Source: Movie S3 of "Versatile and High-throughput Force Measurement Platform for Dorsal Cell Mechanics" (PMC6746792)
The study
The authors grow human cancer cells in a microfluidic channel (1 mm wide, 100 µm high), bind 2.8-µm ligand-coated particles to their upper (dorsal) surface, and use controlled flow to apply force and measure cell mechanics.

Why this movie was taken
It belongs to the bond-strength measurement. Flow is raised in steps of 200 µl/min, 30 s per step, within a 270 s recording. Left panel: time-lapse bright-field view, 10X objective, one image per second; particles attached to cells appear as black dots. The pink arrow gives flow direction; time (s) and flow rate (µl/min) are printed. Right panel: a plot, built up over time, of the fraction of particles on the cells; its axes may rescale. No fluorescent marker is used. The caption does not say which pair was filmed: CD80-coated particles on MDA-MB-231 cells (binding CTLA4), or anti-integrin α5 antibody-coated particles on MDA-MB-231 or U2OS cells. No scale bar is shown.

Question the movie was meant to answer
How do particles on the cells respond to each flow step, and does the fraction remaining bound change?

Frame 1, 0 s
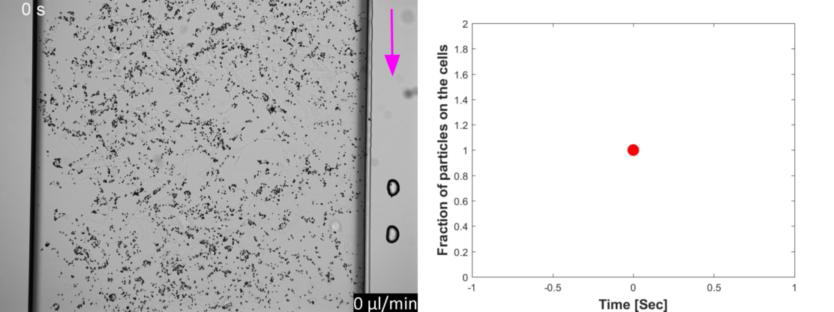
Cancer cells line the floor of this channel, and their upper membranes hold well over a thousand ligand-coated particles through specific receptors: CTLA4 if the beads carry CD80, or α5 integrin if they carry its antibody. Each bead probably sits on many such bonds in parallel. Integrins can also connect through talin and other adaptors to cortical actin, so a pulled bead could let go at the ligand-receptor bond, by a receptor being drawn out of the membrane, or by a membrane tether stretching from the cortex.

Flow along the channel will drag on every bead at once. By my estimate, each 200 µl/min step adds roughly 2 Pa of wall shear, or about 100 pN per bead, and more torque-driven tension on the upstream bonds. Bond lifetime generally depends on force, so losses at each step would report how strongly the population is held.

At 0 µl/min the bonds bear essentially no drag. Beads are spread across the whole channel width, singly and in small clusters that probably mark individual cells, whose thin, transparent bodies are hardly visible here. Some clusters may instead be bead aggregates. The plotted fraction of 1 is the starting reference, so it says nothing yet about bond strength.

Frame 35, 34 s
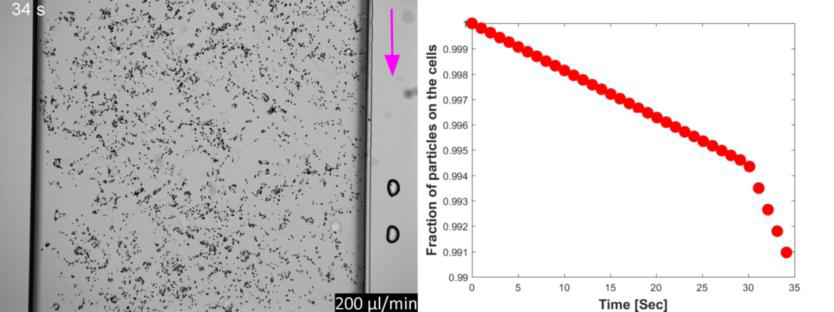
The cells keep nearly all their beads as flow first loads the bonds, while the attachments give slightly: between 31 and 35 s the beads shift together by roughly half a micrometre downstream. The bead pattern is otherwise almost unchanged at 34 s, with 0.991 of the population still plotted as attached, so about 100 pN of drag per bead (my earlier estimate) is below what most attachments withstand. Many bonds probably share that load on each bead, and any that break can re-form while their neighbours hold.

The plotted fraction falls to about 0.994 before flow starts, but the beads' summed darkness stays constant to within about 0.2% over those 30 s, so this early decline is probably counting drift rather than release. From 30 to 34 s the darkness falls by only about 0.3%, so the four- to fivefold steeper plotted slope is not matched by clear detachment.

Each second's plotted drop is nearly identical, and before flow it amounts to less than one bead. The curve therefore looks interpolated between sparser counts, and its straight segments should not be read as second-by-second bond kinetics.

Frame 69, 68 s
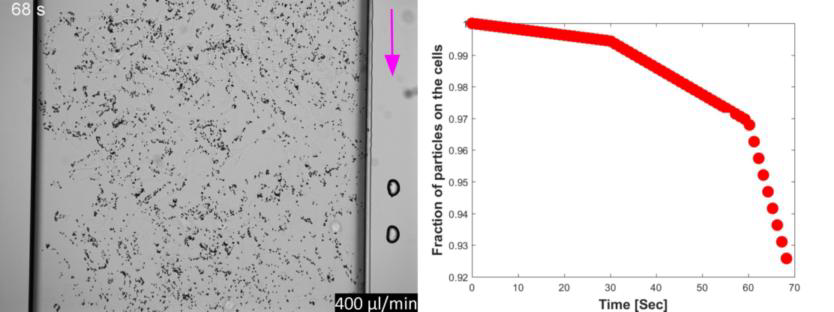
The cells shed beads in two abrupt waves, each as the attachments are jerked downstream together. Through most of the 200 µl/min step they lose little, with the beads' summed darkness going from about 0.996 to 0.990 of its start between 34 and 59 s. As flow rises to 400 µl/min, the beads lurch about 1 µm downstream (59-61 s) and the darkness falls to 0.95 by 63 s. It then holds until 66 s, when a second lurch of about 1.4 µm takes it to 0.82 by 68 s, with beads vanishing across the whole channel width.

The common lurch is what a loaded cortex and its bonds would do if drag rose suddenly. Two waves under one printed setting suggest that the real flow surged in stages, perhaps as the pump caught up, so force at each moment may differ from about 200 pN per bead (my estimate). Some beads are probably weakly held, by few bonds or by resting on other beads, and go in these seconds; as each bond breaks, its neighbours take more load.

The plot instead falls steadily, by 0.0009 and then 0.005 per second, to 0.926. It is thus interpolated and cannot give detachment rates. These frames cannot separate bond rupture from receptor extraction.

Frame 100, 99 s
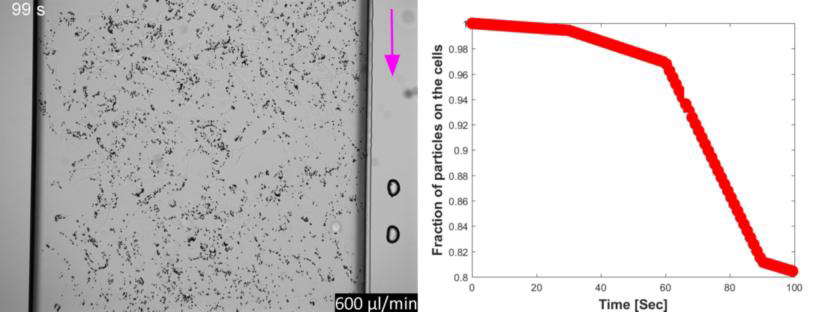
The cells finish shedding the weak beads in one short burst and then hold the rest: the beads' summed darkness falls from 0.82 to 0.79 of its start by 70 s and then stays level for nine seconds at 400 µl/min. A smaller surge at 79-82 s takes it to 0.77. When the setting goes to 600 µl/min at 90 s nothing changes until 93-94 s, when all the beads lurch about 1 µm downstream and the darkness drops to 0.75 within one second, reaching 0.745 at 99 s.

My estimate of steadily stepped force is therefore too simple. Loss follows the sudden shifts of the beads rather than the printed settings, and between 70 and 79 s the beads ease back upstream by about 0.3 µm, as if drag had overshot and then relaxed. The surges probably strip attachments with fewer bonds or loose contact, leaving beads with more bonds or better cytoskeletal anchorage. If the receptor is α5 integrin, force-driven reinforcement through talin and vinculin could add strength, but nothing here shows it.

The plot spreads these events into straight lines, from 0.926 to about 0.81 at 90 s and 0.804 at 99 s. Most clusters remain, thinned by the lost beads.

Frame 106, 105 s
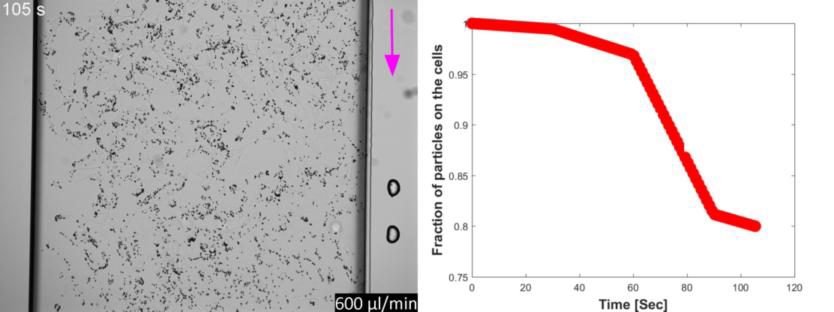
The cells keep holding the remaining beads with little change: bead clusters stay in place halfway through the 600 µl/min step, and the attached fraction slips only from 0.804 to about 0.800. The curve's shallower look at the end comes from the rescaled axis; its plotted slope is still about 0.0008 per second.

The beads' summed darkness falls by only about half a percent over these six seconds, much less than in the single second of the last surge. Loss therefore tapers within the step once the most easily broken attachments have gone. The survivors probably share the load over more bonds or are better anchored, and strengthening after loading would look the same. Nominal drag is about 300 pN by my estimate, though the real force may be unsteady.

The beads shift together by about 0.3 µm downstream, a small give in their attachments or the cortex below. No cluster leaves as a unit, so there is no sign of whole cells peeling off the floor. Bonds could still be breaking and re-forming beneath the beads, but this view cannot show that.

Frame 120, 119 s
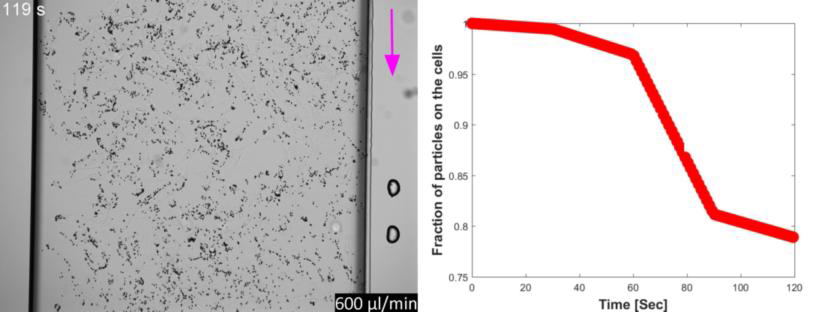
The cells finish the 600 µl/min step still gripping almost all the beads that survived the previous one. The attached fraction slips from 0.800 to about 0.789, while the bead clusters keep their places on the cells.

The loss that does occur is again jerky. The beads' summed darkness holds at 0.74 of its start until 111 s, then drops to 0.73 by 113 s as the beads shift about half a micrometre downstream together, and holds again. Attachments near their limit thus seem to fail when drag briefly rises, while the others stretch and keep hold.

Over the full 30 s, the plot loses only about 3% of the beads present at the step's start, against about 16% at 400 µl/min. More than half of this step's fall in darkness came in the single second of the first surge, so loss tapers under the maintained setting. That fits a weak group being stripped away, leaving beads held by more bonds or better anchored. Adaptor-driven reinforcement, possible if the receptor is α5 integrin, would also give a taper, so the two remain unseparated.

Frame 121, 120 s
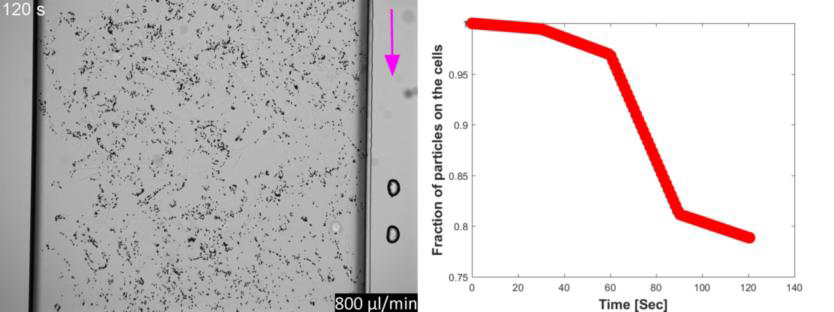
The cells have kept their beads through the first moment of the 800 µl/min step: the clusters sit where they were one second earlier, and the attached fraction stays at about 0.789. Drag on each bead should now be heading toward roughly 400 pN by my earlier estimate, though flow in the channel may lag the printed setting while the pump and tubing catch up. The beads do not lurch downstream as they did in earlier surges, which suggests that the real force has not yet jumped.

No large group of attachments therefore fails as the setting is raised, but one second is too short to show how the survivors' bonds tolerate it. If these beads share load over many bonds or are well anchored, loss should stay slow; a steeper fall would mean that this force is approaching their limit.

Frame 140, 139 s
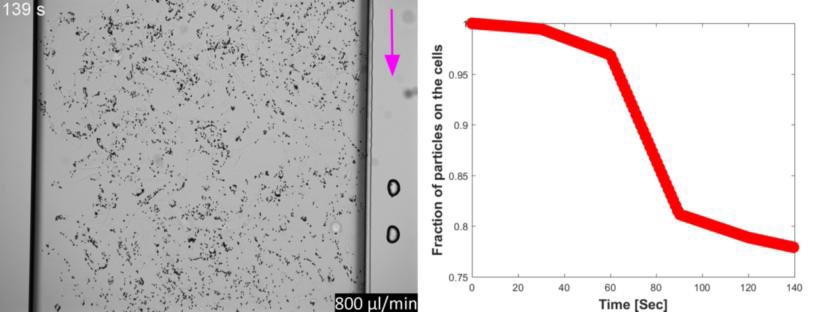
The cells keep almost all the surviving beads: the setting is up by a third, to about 400 pN per bead by my estimate, yet the plotted loss slows. The attached fraction slips from about 0.789 to 0.779 over 19 s, or roughly 0.0005 per second against 0.0008 in the previous step. The steeper fall that would have marked these attachments' limit has not come.

The beads do creep, by a median of about half a micrometre downstream over the interval, in several small shifts. The cortex and attachments are thus yielding slowly while still holding. No single lurch comparable to the earlier surges marks this step, so the real drag may not have risen as sharply as the printed flow.

If it did rise, the second slowdown suggests a graded spread of attachment strengths, with each step depleting the weakest left. The survivors probably have many bonds or cytoskeletal anchorage. Partial wrapping by the membrane, shelter from drag inside clusters, or nonspecific sticking could also hold them. Strengthening during loading would slow loss too, and nothing here separates it from selection.

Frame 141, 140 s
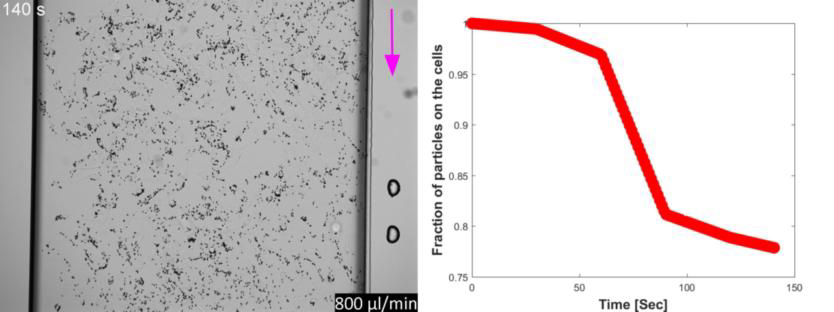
The cells hold their beads without visible change over this one second, 20 s into the 800 µl/min step. The clusters keep their places and the attached fraction stays near 0.779; the curve looks steeper only because its time axis has been rescaled. At the current loss of roughly 0.0005 per second, only about one or two beads would be expected to leave the whole field in a second, so a still pattern is what slow, scattered detachment should look like.

The sustained load has therefore not set off a sudden collective failure of the remaining attachments. Single bonds under each bead may still be breaking and re-forming, with neighbouring bonds probably carrying the load meanwhile, but this view cannot resolve that. Nor does so short an interval help separate selection of strong attachments from strengthening under force.

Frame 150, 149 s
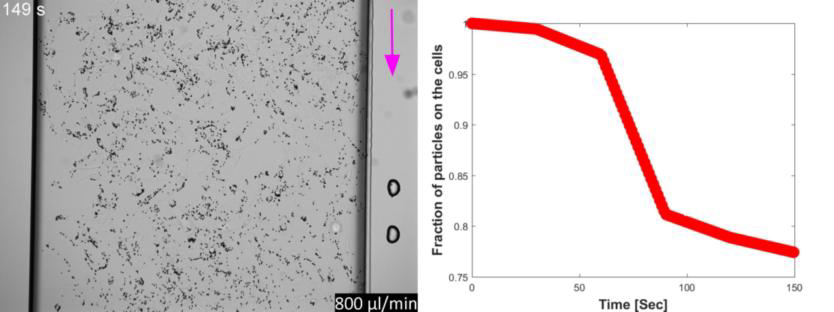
The cells complete the 800 µl/min step with nearly all of their strongly held beads still attached. Bead clusters keep their places from 140 to 149 s, and the fraction slips only from about 0.779 to 0.775, the same slow rate as earlier in the step. This step removes just under 2% of the beads present at its start, against about 3% at 600 and 16% at 400 µl/min. That fits the graded depletion of weak attachments suggested earlier, provided the real drag followed the setting.

The loss is slow but real: the beads' summed darkness also falls by a little under 1% of its start over these nine seconds, whereas it was flat before flow began. The beads shift a further 0.2 µm or so downstream as a group, so the cell cortex and membrane, or the bonds themselves, are probably still stretching slowly beneath the load.

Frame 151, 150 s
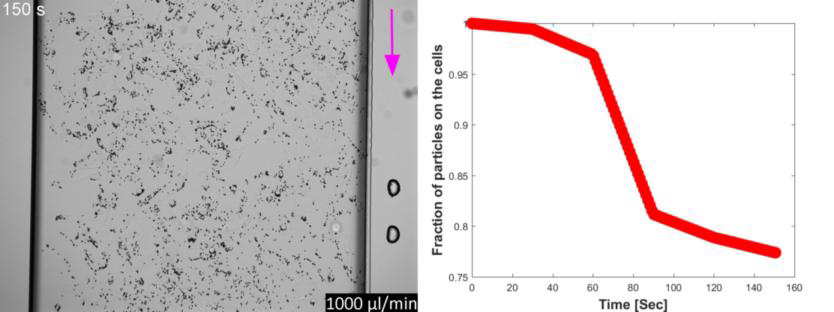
The cells still hold their surviving beads as the setting rises to 1000 µl/min: clusters keep their places across this second, and the attached fraction stays near 0.774. Wall shear should be heading toward about 10 Pa, or roughly 500 pN of drag per bead by my earlier estimate, although flow may lag the printed value. Neither the beads nor whole clusters are swept off at the switch, so the cells' own grip on the floor apparently holds too.

In simple models of bond rupture, each equal increase in force per bond multiplies the breaking rate by the same factor, so a uniform population should lose beads ever faster. The slowing loss up to now therefore still points to unequal attachments, strengthening under load, or both. One second cannot show whether this step reaches the survivors' limit; a steeper fall over the next 30 s would suggest that it does.

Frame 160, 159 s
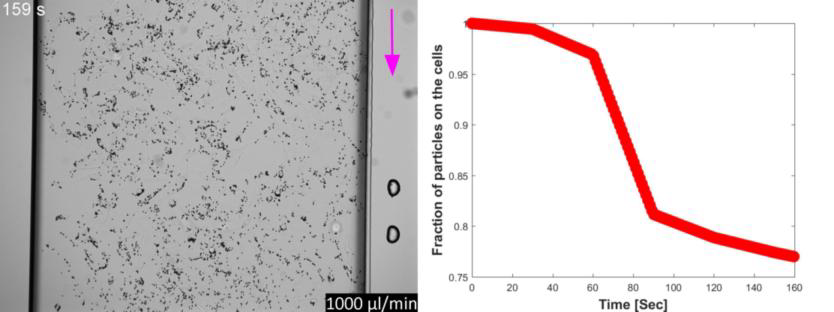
The cells are now holding their beads against about 500 pN of drag each (my estimate), without the steeper loss that would mark the survivors' limit. Clusters keep their places through the first 9 s at 1000 µl/min, and the attached fraction slips only from about 0.774 to 0.770. That is 0.0004-0.0005 per second, no faster than at 800 µl/min despite a quarter more drag, so the remaining attachments still look stronger than this load.

The stillness also says something about the membrane. In other cells, tens of piconewtons can keep a single membrane tether growing, so a bead held only by one such tether should drift visibly downstream. No such drift is seen, so the load is probably spread over many receptors whose membrane stays coupled to the cortex, though shifts of a few micrometres could escape notice. Selection and strengthening under force remain unseparated.

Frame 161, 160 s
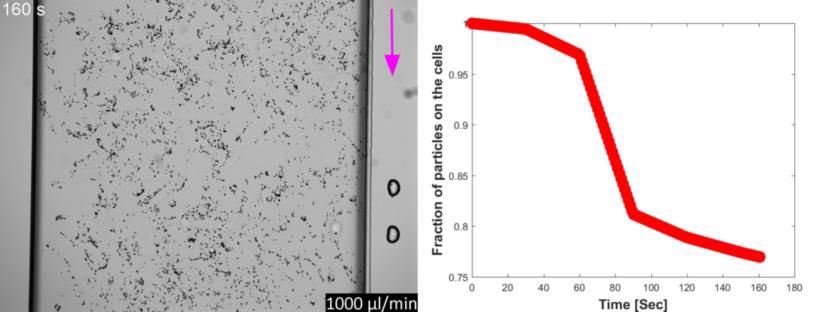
The cells hold their beads with no visible change over this second, 10 s into the 1000 µl/min step: clusters keep their places and the attached fraction stays near 0.770. The curve bends differently only because its time axis has been stretched to 180 s. At the recent loss of about 0.0005 per second, a bead or two leaving somewhere in the field would be the most to expect, too few to see here.

The surviving attachments are thus carrying a steady load of about 500 pN per bead, by my estimate, without a sudden collective failure. Individual ligand-receptor bonds probably still break and re-form under each bead, with neighbours taking up the load meanwhile, but that lies below what this view resolves. One more second cannot tell selection of strong attachments from strengthening under force.

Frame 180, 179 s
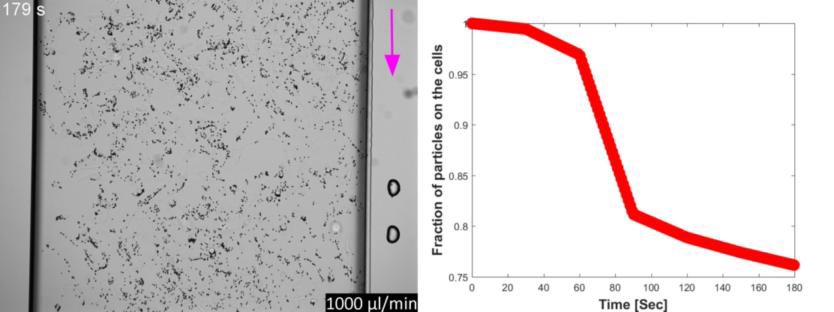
The cells complete the 1000 µl/min step still holding about three quarters of their original beads, so even about 500 pN per bead, by my estimate, has not reached the limit of most attachments. Clusters keep their places while the attached fraction slips from 0.770 to about 0.762, a steady 0.0004 per second.

The whole step removes about 1.6% of the beads present at its start, against just under 2% at 800 and about 3% at 600 µl/min. The yield from each added load is still falling, though by less each time, as if the graded weaker attachments are nearly used up and a strongly held majority remains.

The beads creep downstream by a median of only about 0.4 µm over these 19 s, much of it in a small shift at 160-161 s. That slow, shared give suggests stretching of the cortex or of many bonds, and is far less than expected of beads on single, freely growing membrane tethers. Cortical anchorage of many receptors is more likely. In other cells integrin links strengthen within minutes under force, so strengthening could contribute here, but selection alone would also explain the curve.

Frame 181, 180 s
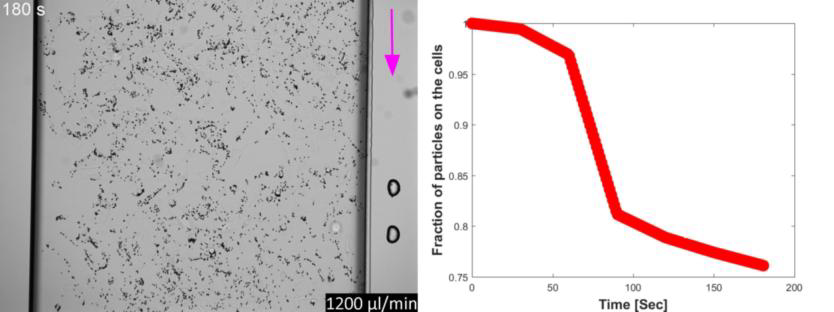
The cells keep their surviving beads as the setting rises to 1200 µl/min: clusters hold their places across this second, and the attached fraction stays near 0.76. The curve's tail looks steeper only because the time axis now runs to 200 s. Drag should be heading toward roughly 600 pN per bead by my earlier estimate, though flow in the channel may lag the printed value.

The cells themselves probably feel several nanonewtons from the flow at this setting, plus the pull of their beads. In other adherent cells, focal adhesions carry forces of that order, so it is reasonable that no cluster is seen leaving with its cell.

No collective failure accompanies the switch, but one second cannot show whether the slow decline of about 0.0004 per second will continue. If loss stays that slow or slower, this load too is below what most of the remaining attachments withstand.

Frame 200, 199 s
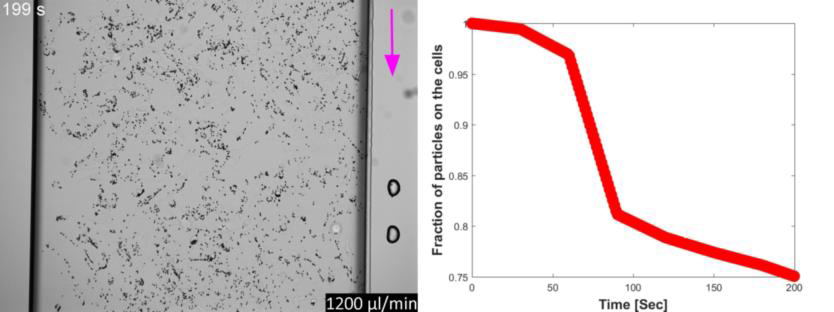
The cells are now losing beads faster again, the first such rise in the plotted rate since 400 µl/min. The attached fraction falls from about 0.762 to 0.751, roughly 0.0006 per second against 0.0004 in the previous step. At a nominal 600 pN per bead, by my estimate, drag is probably reaching the next weakest attachments, although most clusters still keep their places and creep downstream by only about 0.6 µm. My earlier view that the weaker attachments were nearly used up now looks premature.

Some failures may be collective. Between 181 and 182 s an arc of beads swings away, and a compact clump appears about 70-90 µm downstream and stays there. Probably a cell edge, or a chain of beads joined to each other, peeled, folded over and caught again. Near the end of the interval, another dense clump turns on its spot, and a bright rounded body nearby fades as the beads beside it are pushed downstream. That may be a rounded cell bending over under the flow, or being dislodged.

Loss at this load may therefore mix broken bead attachments with failing cell-floor adhesion, which would blur the plotted fraction as a measure of bond strength.

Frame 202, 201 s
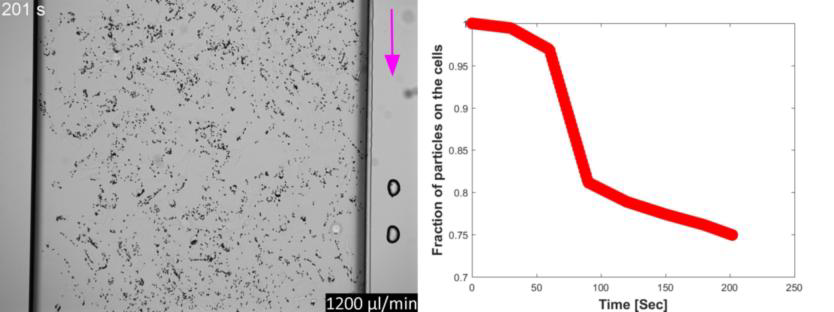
The cells keep their surviving beads with no visible change over these two seconds, about 20 s into the 1200 µl/min step. Clusters hold their places, and the attached fraction slips from about 0.751 to 0.750. The curve's tail looks flatter only because both axes have been rescaled. At the recent loss of about 0.0006 per second, only a few beads would be expected to leave the whole field, too few to pick out here.

The local failures suspected just before have therefore not spread to neighbouring clusters. The dense clumps still present stay put, so whatever holds them is carrying the load for now, whether bead-receptor bonds, bead-bead contacts or the cells' adhesions to the floor. That fits scattered failure of the weakest attachments better than a general collapse at roughly 600 pN per bead (my estimate), but two seconds cannot show whether more cells will start to peel.

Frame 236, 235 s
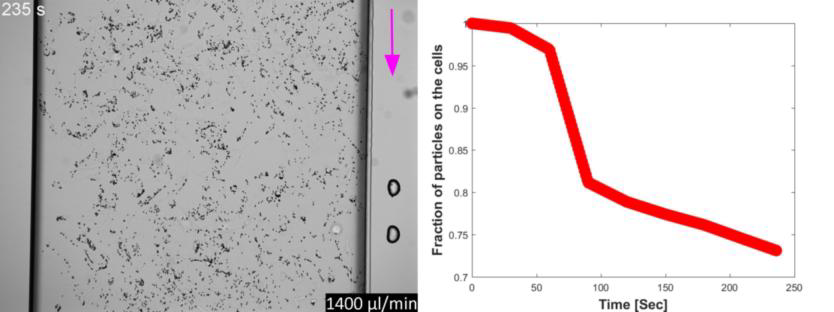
The cells carry the step to 1400 µl/min without a faster loss of beads, although drag should now approach 700 pN per bead by my earlier estimate. The attached fraction falls from 0.750 at 201 s to about 0.745 at the end of the 1200 µl/min step, then to 0.731 at 235 s, still close to 0.0006 per second. The rise in loss at 1200 µl/min was therefore not the start of a runaway failure. That step removed about 2% of the beads it began with, and this one is on a similar course.

Not all of this loss is simple drag on single beads. Between 215 and 217 s, beads along a strip only about 80 µm wide, running with the flow through the whole field, shift or vanish, and the strip loses roughly a tenth of its bead darkness. Something loose probably brushed along it.

The dense clump in this strip is not torn off. It turns to lie along the flow and is drawn about 15 µm downstream by 235 s, trailing thin lines on its upstream side, as if a cell edge or membrane strands were stretching while they hold. Most other attachments creep by only about half a micrometre, and no peeling front spreads.

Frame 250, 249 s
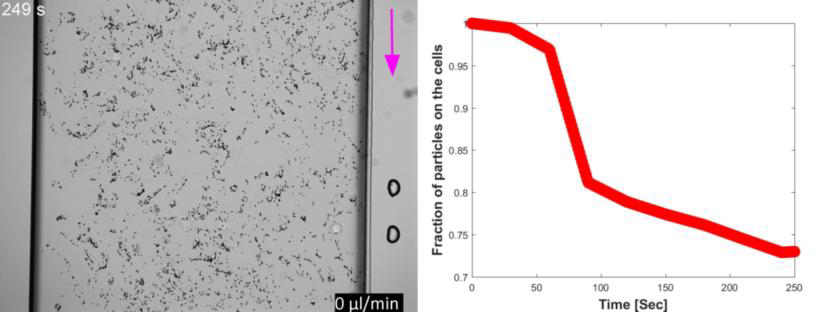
The cells pull their beads back upstream once the drag is removed. Flow is set from 1400 to 0 µl/min at 240 s, and from about 242 s virtually the whole bead population recoils, by a median of about 1 µm by 249 s and by more than 2 µm in places, fast at first and then slowing. Cortex, membrane and bonds had therefore been stretched by the load and stored part of it elastically. The gradual return is what a viscoelastic cell surface would give, though falling flow may set some of its pace. The dense clump drawn out along the flow springs back much further, by about 11 µm.

Recoil also shows that these beads are still mechanically linked to the cells. If they were lying loose, they would stay where the flow left them.

The attached fraction levels off at about 0.73, and the beads' summed darkness stops falling too, which supports force as the cause of the recent slow losses. The last loaded step took only about 2% of the beads it began with, so most attachments outlasted it, at about 700 pN each by my estimate. The very slight upturn more likely reflects counting or a few recaptured beads than broad rebinding.

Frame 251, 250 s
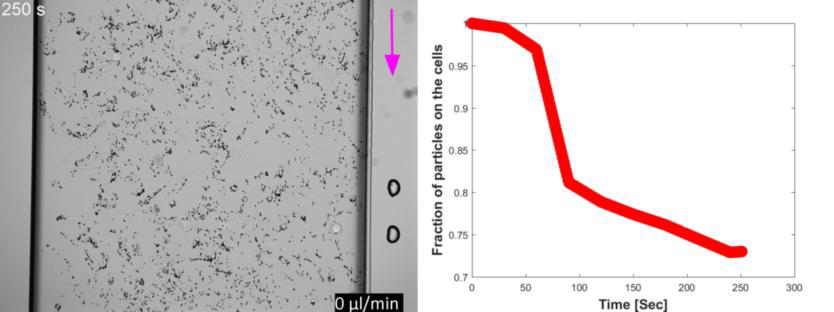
The cells hold their remaining beads over this second, 10 s after flow stopped: no bead group leaves and the attached fraction stays near 0.73. Any recoil within it is only about 0.1 µm, because the upstream return that followed release is now slowing. The curve looks compressed only because its time axis now runs to 300 s.

With almost no drag on the beads, the surviving bonds are probably breaking and re-forming at their unloaded rates, and many bonds per bead would make it unlikely that all are open at once. Continued attachment is therefore expected whether these beads were simply the best attached from the start or were strengthened under force. No delayed release follows the earlier load of about 700 pN per bead (my estimate), so there is no sign that it left attachments badly weakened.

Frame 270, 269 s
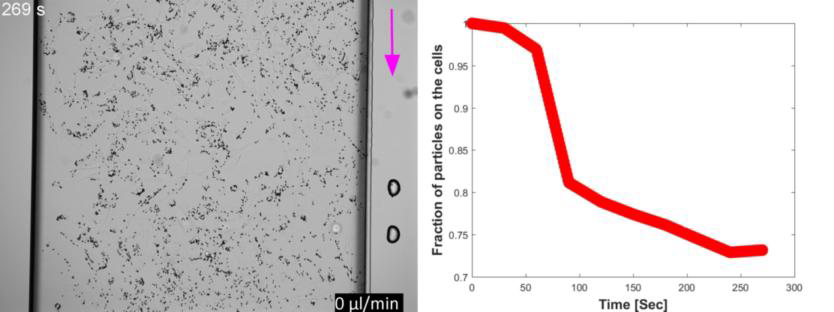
The cells end the recording still holding about 73% of their beads, and their surfaces are still relaxing. Over the last 19 s without flow the beads recoil a further half micrometre or so, bringing the total since release to about 1.4 µm, and the return is nearly spent. That roughly cancels the 1.5 µm they crept after 119 s, so much of that give was elastic rather than slippage. In another recording from this study, a single bead pulled almost 6 µm by flow also came only gradually, and partly, back. The dense clump returns nearly to its place at 199 s, and the bright rounded body that faded then reappears, so it was probably a cell bent over by the flow rather than lost.

Most attachments therefore outlast brief loading to about 700 pN per bead (my estimate), and the force that would remove half the beads was never reached. About three-fifths of the plotted loss fell in the 400 µl/min step.

The attached fraction creeps up from about 0.729 when flow stopped to 0.732, with no new group of beads settling, so counting is a likelier cause than rebinding. Whether the survivors began stronger or strengthened under force remains open, since no second loading tests them.

